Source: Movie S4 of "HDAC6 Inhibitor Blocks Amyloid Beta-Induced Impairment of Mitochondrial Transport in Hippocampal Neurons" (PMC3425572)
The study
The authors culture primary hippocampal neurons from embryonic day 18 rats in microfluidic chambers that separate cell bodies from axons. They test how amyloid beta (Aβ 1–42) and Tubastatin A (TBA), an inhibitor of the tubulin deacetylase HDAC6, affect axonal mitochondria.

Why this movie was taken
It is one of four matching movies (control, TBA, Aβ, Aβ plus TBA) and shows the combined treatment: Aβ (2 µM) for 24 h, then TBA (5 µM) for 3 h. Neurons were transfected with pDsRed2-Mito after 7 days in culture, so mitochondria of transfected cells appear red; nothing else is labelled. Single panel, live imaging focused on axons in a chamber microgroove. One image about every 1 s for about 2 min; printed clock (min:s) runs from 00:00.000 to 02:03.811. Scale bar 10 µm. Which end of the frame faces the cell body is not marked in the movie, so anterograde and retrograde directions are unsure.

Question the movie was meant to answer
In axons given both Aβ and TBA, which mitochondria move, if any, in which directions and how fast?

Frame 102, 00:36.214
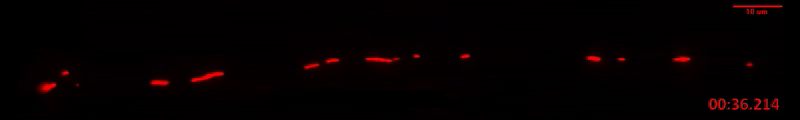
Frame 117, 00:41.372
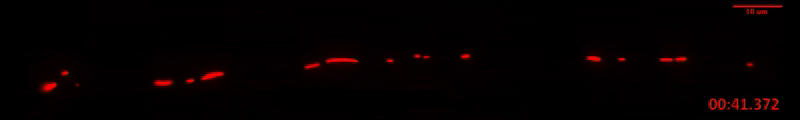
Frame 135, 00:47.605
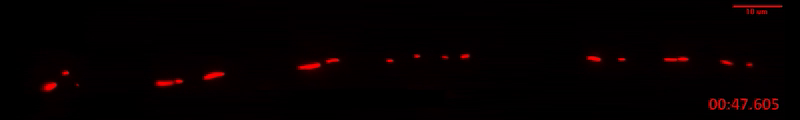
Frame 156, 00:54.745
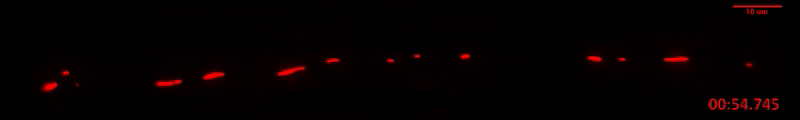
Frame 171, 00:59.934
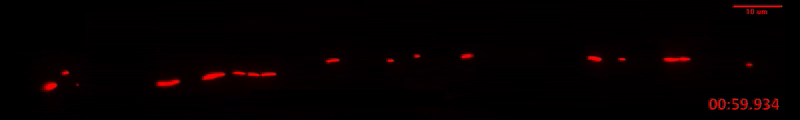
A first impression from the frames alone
A runner seems to pick up docked mitochondria one after another and form a convoy. The bright rod leaves the crowded overlap with nothing but a punctum left behind. It passes one docked mitochondrion that stays and then reaches a second, whose site is empty afterwards and remains empty. By frame 171 three mitochondria of similar length travel nearly evenly spaced, and they pile up at the next docked organelle. Permanent vacating of two long-held sites just after a runner arrives is more than simple overlap and passage. Inference: membrane contact may tow residents, pull them off an anchor such as syntaphilin, or lend motors, while one resident in between resists. A hidden organelle or a swapped identity remains possible.

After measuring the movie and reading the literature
Moving mitochondrion joined by two parked neighbours
In one nerve fibre, a moving mitochondrion paused at three parked ones and went on with most of one and all of another, but such departures came no more often just after an arrival than chance would give, so nothing shows that it pulled them.

The test this claim needs came out against it. If contact released parked mitochondria, departures should cluster after arrivals. In this movie 3 of 7 vacated sites fell within 10 s of an arrival, against 2.56 expected from random timing (P=0.50; arrivals read by eye, small n). Photoconversion, a fusion marker or an anchor label would settle the cause; none exists here.

What is seen is real but smaller than first described. A left-going runner (intensity about 107) stops for 7-9 s against a parked rod (165). About 219 then leaves and a punctum of about 59 stays; the sums agree. The pair crosses a second resident, unchanged at about 140. It reaches a third mitochondrion (157), and 371-409 moves on against 376 expected. That site empties fully. At frame 171 three bodies travel 2.4-2.9 µm apart, then pile up at the next cluster, from which one body of 93-100 emerges. So 2 of 3 residents met in this stretch left with the runner, one only in part.

Several measurements cut against towing. Over the whole movie 18 of 21 scored passes left the resident in place. The third mitochondrion was not long docked: it had moved left itself and had rested only about 24 s. One body left that site alone, paused about 3 s, and the others followed, so they were not rigidly joined. Four vacated sites had no arrival in the previous 15 s.

In the other movies departure after a pass occurred in 0 of 16 control passes, 0 of 7 Aβ passes and 1 of 14 hand-picked TBA passes. A second TBA resident left its place after a large mitochondrion crossed it, but in the opposite direction. No second serial gathering was seen.

I favour shared stopping and restarting of mitochondria that already tend to move the same way (about 65%). Contact-driven release, about 25%, remains possible for this one axon. Cause and mechanism are untested, and leftward as toward the cell body is inferred from Fig. 3A's convention, whose kymograph is not this movie.

The source paper, read in full, with all four figures viewed, does not report it; File S1 was not available. The nearest paper I opened, PMC10175236, shows a moving mitochondrion fusing with a stationary one in rat hippocampal axons, moving on and dividing. What remains new is only that two such departures came in series, once.

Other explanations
R1, contact-driven release (tether, brief fusion then fission, shared motors), about 25%. For: A divides during contact, part leaving and a punctum staying; one TBA event; a TBA resident near x 238 also left its place at about frame 303, just after a large right-going mitochondrion crossed it, but moved the opposite way to that mover, so it would be displacement, not towing; a fusion, joint move and division is published in this cell type. Against: timing test P=0.50-0.70; 18 of 21 passes leave the resident in place; the middle resident touched by the same convoy stayed; staged exit from B. R2, swapped identity (part of the runner stays at A, all of A leaves): same sums; the punctum shares A's old right edge, which favours an A remnant; not excluded. R3, A was two overlapping organelles rather than one that split: open; A shows one peak before contact. R4, overlap, focus, repeated frames or saturation, about 5%: repeats filtered, neighbours stable, sites stay changed. R5, a second axon in the groove, about 5%: tracks follow one curved line but it cannot be excluded. R2 and R3 concern details of A and are not added to the shares.

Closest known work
Nearest: PMC10175236 (opened, passages read): rat hippocampal axons; a moving mitochondrion fuses with a stationary one, the joined body moves on, then divides and leaves a piece at a new position (Fig. 2F). Same: a mover meets a resident, both move on, a piece is left. Differs: anterograde, one partner, redox sensor shows the fusion. What is left as new: only two such departures in series along one track, seen once and with no sign of cause. PMC4705540 (opened, passages): Drosophila axons, 27 of 35 fusion/fission events between stationary and moving mitochondria; no serial departure. PMC13131547 (opened, passages): model of collisions and jams; no pick-up in what I read. PMC2771091 (kiss-and-run and motility) was not available. PMC4798454: title and opening only.

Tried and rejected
Timing of departures against arrivals: no excess. My earlier Poisson range of 0.05-0.19: withdrawn, its exposures and counts were guesses. My earlier '17 of 20 passes stay': wrong, the narrow rescoring gives 18 of 21. Wide-window scoring: replaced, since neighbours parked in the window gave false ratios (e.g. x 65, 165; control 304, 565; Aβ 180), which become 0.69-1.02 in the narrow window; x 65 stays in place but dims (0.69), as does x 622 (0.69). The x 137 resident did leave its place, moving about 17-20 px left from frame 309 after two movers crossed it at about 294-302; I count it as a departure after contact, but arrivals covered 0.81 of its eligible time. Vacated sites without a recent arrival, all against contact as cause: x 188-194 at frame 44, 150-155 at 117, 214-221 at 255, 234-241 at 285; some are edge shifts of a cluster, as the detector takes any stretch of 6 px or more. The same detector found 0 sites in control, 5 in TBA and 4 in Aβ. In TBA, the x 592 site emptied at frames 99-104 was a mover's 13-s stop, with the other mover passing about 9 s earlier; the x 232 event is a small shift. The detector does not return the TBA x 293 event, so it misses some. Simple overlap and passage: rejected for A and B. Rigid tow: rejected at B.

